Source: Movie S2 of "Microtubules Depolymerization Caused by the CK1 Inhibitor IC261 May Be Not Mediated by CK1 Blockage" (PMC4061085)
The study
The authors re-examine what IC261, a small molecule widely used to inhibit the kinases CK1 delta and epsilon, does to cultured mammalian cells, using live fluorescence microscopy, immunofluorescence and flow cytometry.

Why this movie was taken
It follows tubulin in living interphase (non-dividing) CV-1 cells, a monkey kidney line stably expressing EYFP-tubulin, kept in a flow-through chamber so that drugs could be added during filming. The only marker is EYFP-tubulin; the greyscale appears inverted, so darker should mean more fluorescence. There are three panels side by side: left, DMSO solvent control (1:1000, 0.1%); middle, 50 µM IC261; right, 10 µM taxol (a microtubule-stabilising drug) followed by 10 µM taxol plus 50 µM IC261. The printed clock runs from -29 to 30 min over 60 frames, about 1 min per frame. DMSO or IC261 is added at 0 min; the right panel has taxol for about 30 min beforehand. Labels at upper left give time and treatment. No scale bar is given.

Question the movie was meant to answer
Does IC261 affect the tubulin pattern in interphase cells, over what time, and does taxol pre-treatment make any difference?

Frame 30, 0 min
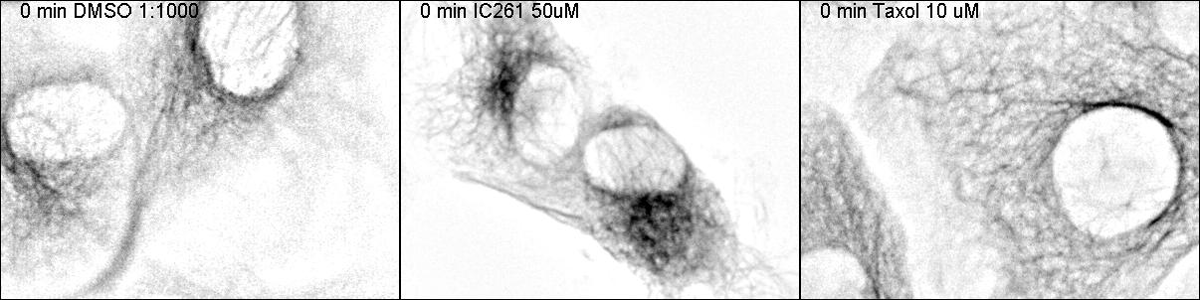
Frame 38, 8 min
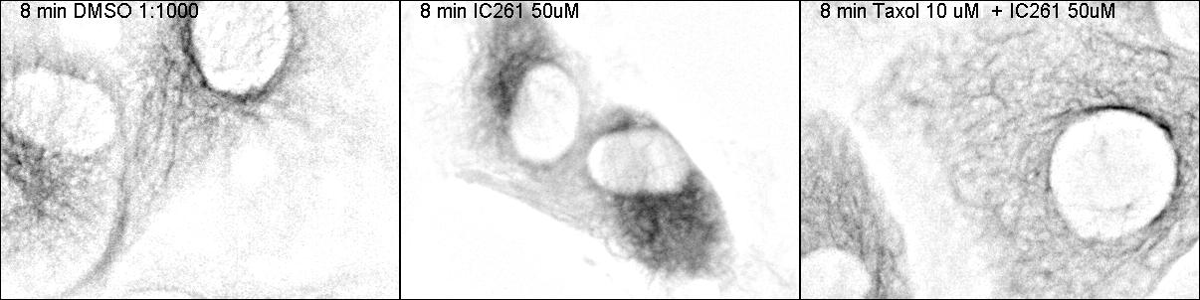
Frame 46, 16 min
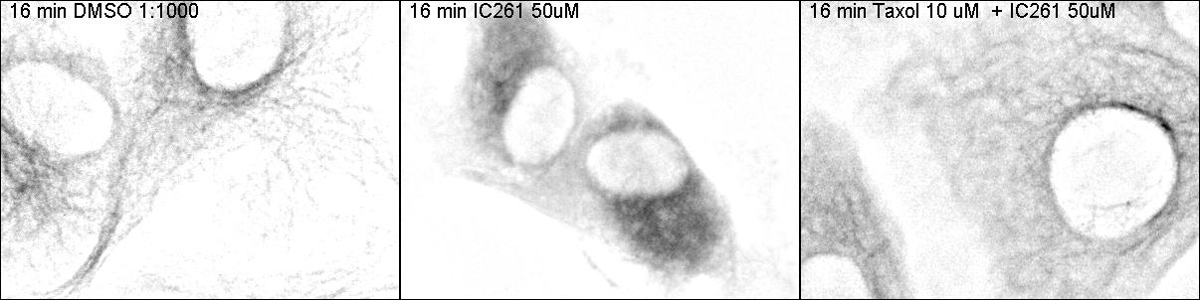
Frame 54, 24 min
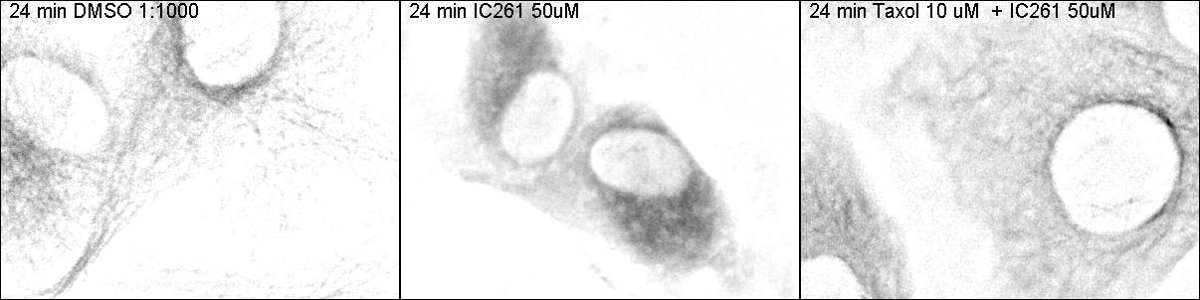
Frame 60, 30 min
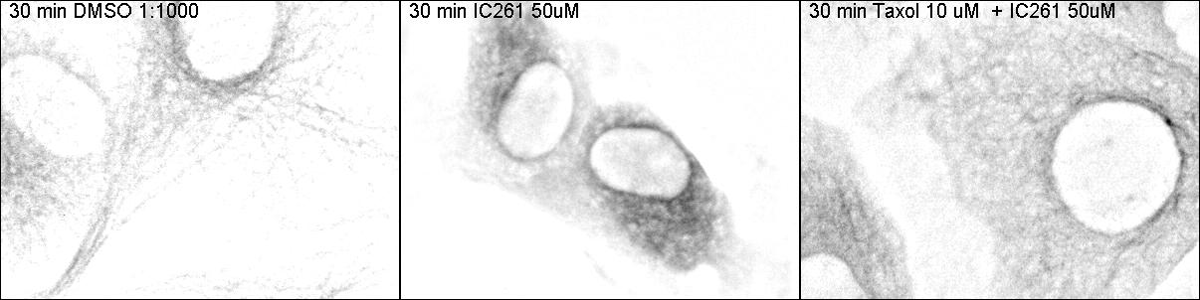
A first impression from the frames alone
Apparently depolymerised tubulin keeps a steep, lasting concentration step in the cytoplasm. The frames show filaments dissolving into a smooth pool, yet the dense wedge under the lower nucleus stays where the dense polymer had been. It borders much paler cytoplasm fairly abruptly for over 20 min. Free tubulin dimers would be expected to even out across a cell within seconds to minutes. Something must therefore maintain the step: a large change in cell thickness, a boundary between two overlapping cells, or tubulin held in oligomers, drug complexes or organelle-rich cytoplasm. The notes mention thickness or retention, but the sharpness of the step makes it a real test of whether the pool is freely soluble.

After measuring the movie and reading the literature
Tubulin step is probably cell thickness and border
In the one cell pair filmed, a region stays nearly four times brighter than its neighbour after a drug dissolves the microtubules, most likely because a thick cell body meets a thin neighbouring sheet at a cell border rather than because free tubulin is held in place, though no membrane or thickness marker was used.

When microtubules dissolve, the freed tubulin should spread through the cytoplasm. The first reader saw a dense pool keep a border with paler cytoplasm for over 20 minutes and asked whether tubulin was being held there. The tests that would decide this (volume marker, membrane stain, z-stack, FRAP) cannot be run on this movie, and there is one step in one cell pair.

The brightness difference is real. The dense wedge is 3.9 times the pale zone before full depolymerisation, 3.9 times at 8-15 min and 3.5 times at 23-30 min; white clipping makes these approximate. But it is not sharp: its 25-41 px width matches the same cell's tapering outer edge and is three to four times the width of the nuclear border.

Within the wedge, the polymer core lost signal while the right side gained it, and the same happened beside the upper nucleus. The pale zone gained nothing. So tubulin seems to move within each dense region, but not into the pale zone. Retention could do this; so could a border between two cells.

Other evidence favours the border. Each of two nuclei has its own microtubule focus. At the foot of the step the signal dips below both sides in 24/24, 23/24 and 21/24 post-drug frames at three neighbouring offsets, against 0/24 at two control positions. A dip is expected where two thin cell edges meet, not from a simple concentration step. It is patchy farther toward the margin and absent near the nucleus, and at some offsets it was present before the drug, so it is likely a standing feature of the cells. A furrow in one binucleate cell remains possible.

Live imaging was epifluorescence, so brightness includes thickness. In the single mitotic cell at the same dose, spindle signal fell from 108 to 32 in three frames while cytoplasm on both sides rose; Figure 4 row 5 shows even cytoplasm afterwards, and Figure S4 shows similar exchange at lower doses. That is one cell in a different cell-cycle state. Against my reading, the upper pool grew brighter relative to the pale zone (2.1 to about 3), which thickness must also explain.

Figure 3 shows the step without comment in the passages read. Thickness confounding is established. Uneven soluble tubulin is known in dividing cells but is about 1.2-fold in the nearest case.

Seen: ratio, width, dip, regional changes. Untested: thickness, membrane, cause. I put thickness with or without a border at 82%, and tubulin retention at 5%.

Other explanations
Thickness change or furrow alone within one binucleate cell: included in the 82%; two microtubule foci and the trough count against it, the patchiness of the trough counts for it.
Excluded volume (accessible water differs between sides): about 6%. Organelles normally crowd the perinuclear side, which would lower the wedge (general knowledge); untested here.
Tubulin held in oligomers, drug complexes or on membranes: about 5%. For: steady ratio, no pale gain, mottling. Against: spread within the wedge and in the S4 cell, the trough.
Residual short microtubules: about 4%. For: streaks to about frame 38-40. Against: Laplacian 13.1 (f31) to 4.5 (f46), though focus affects it.
Display clipping: exaggerates contrast but the pale zone stays well above zero; other causes about 3% together.

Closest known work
Nearest: PMC8418531 (opened): in Cos7 cells and a model, fluorescence follows cell thickness near the edge, and ratioing to a second volume-related signal reduces this. Same: projected brightness confounded by thickness. Differs: biosensors, no tubulin, no drug. Nothing is left as new except an example.
PMC4061085 (opened; source): same cells in Figure 3, step visible, not discussed in passages read.
PMC11222656 (opened): in nocodazole-treated C. elegans oocytes soluble tubulin concentrates about 1.2-fold in the nuclear volume, with organelle exclusion proposed. Same: unpolymerised tubulin can be uneven. Differs: meiosis, enclosed region, much smaller ratio.
PMC2599886 (opened): cites Salmon 1984 (not opened) for tubulin diffusion of about 5 µm2/s, supporting the premise of rapid evening-out.
PMC7916759 (opened by keyword, no matching passage; abstract seen): IC261-tubulin crystal structure; nothing on distribution found.

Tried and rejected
My first version said the trough was weaker before the drug: a check shows this holds only at offsets up to about +7 px; at +10 to +22 px it was as frequent or more frequent before. I had also used the unchanged ratio as evidence against retention; it does not separate the two and is withdrawn. Offsets -20/-14 px cross the nucleus and were discarded. Upper-pool edge fits had negative baselines, and lower-margin widths (3-30 px) were too variable. S4 neighbour interphase cells were too faint for a step test. Pre-drug extrapolation is affected by focus drift. No scale bar, so no diffusion coefficient is claimed. Ten searches returned no matching interphase report.

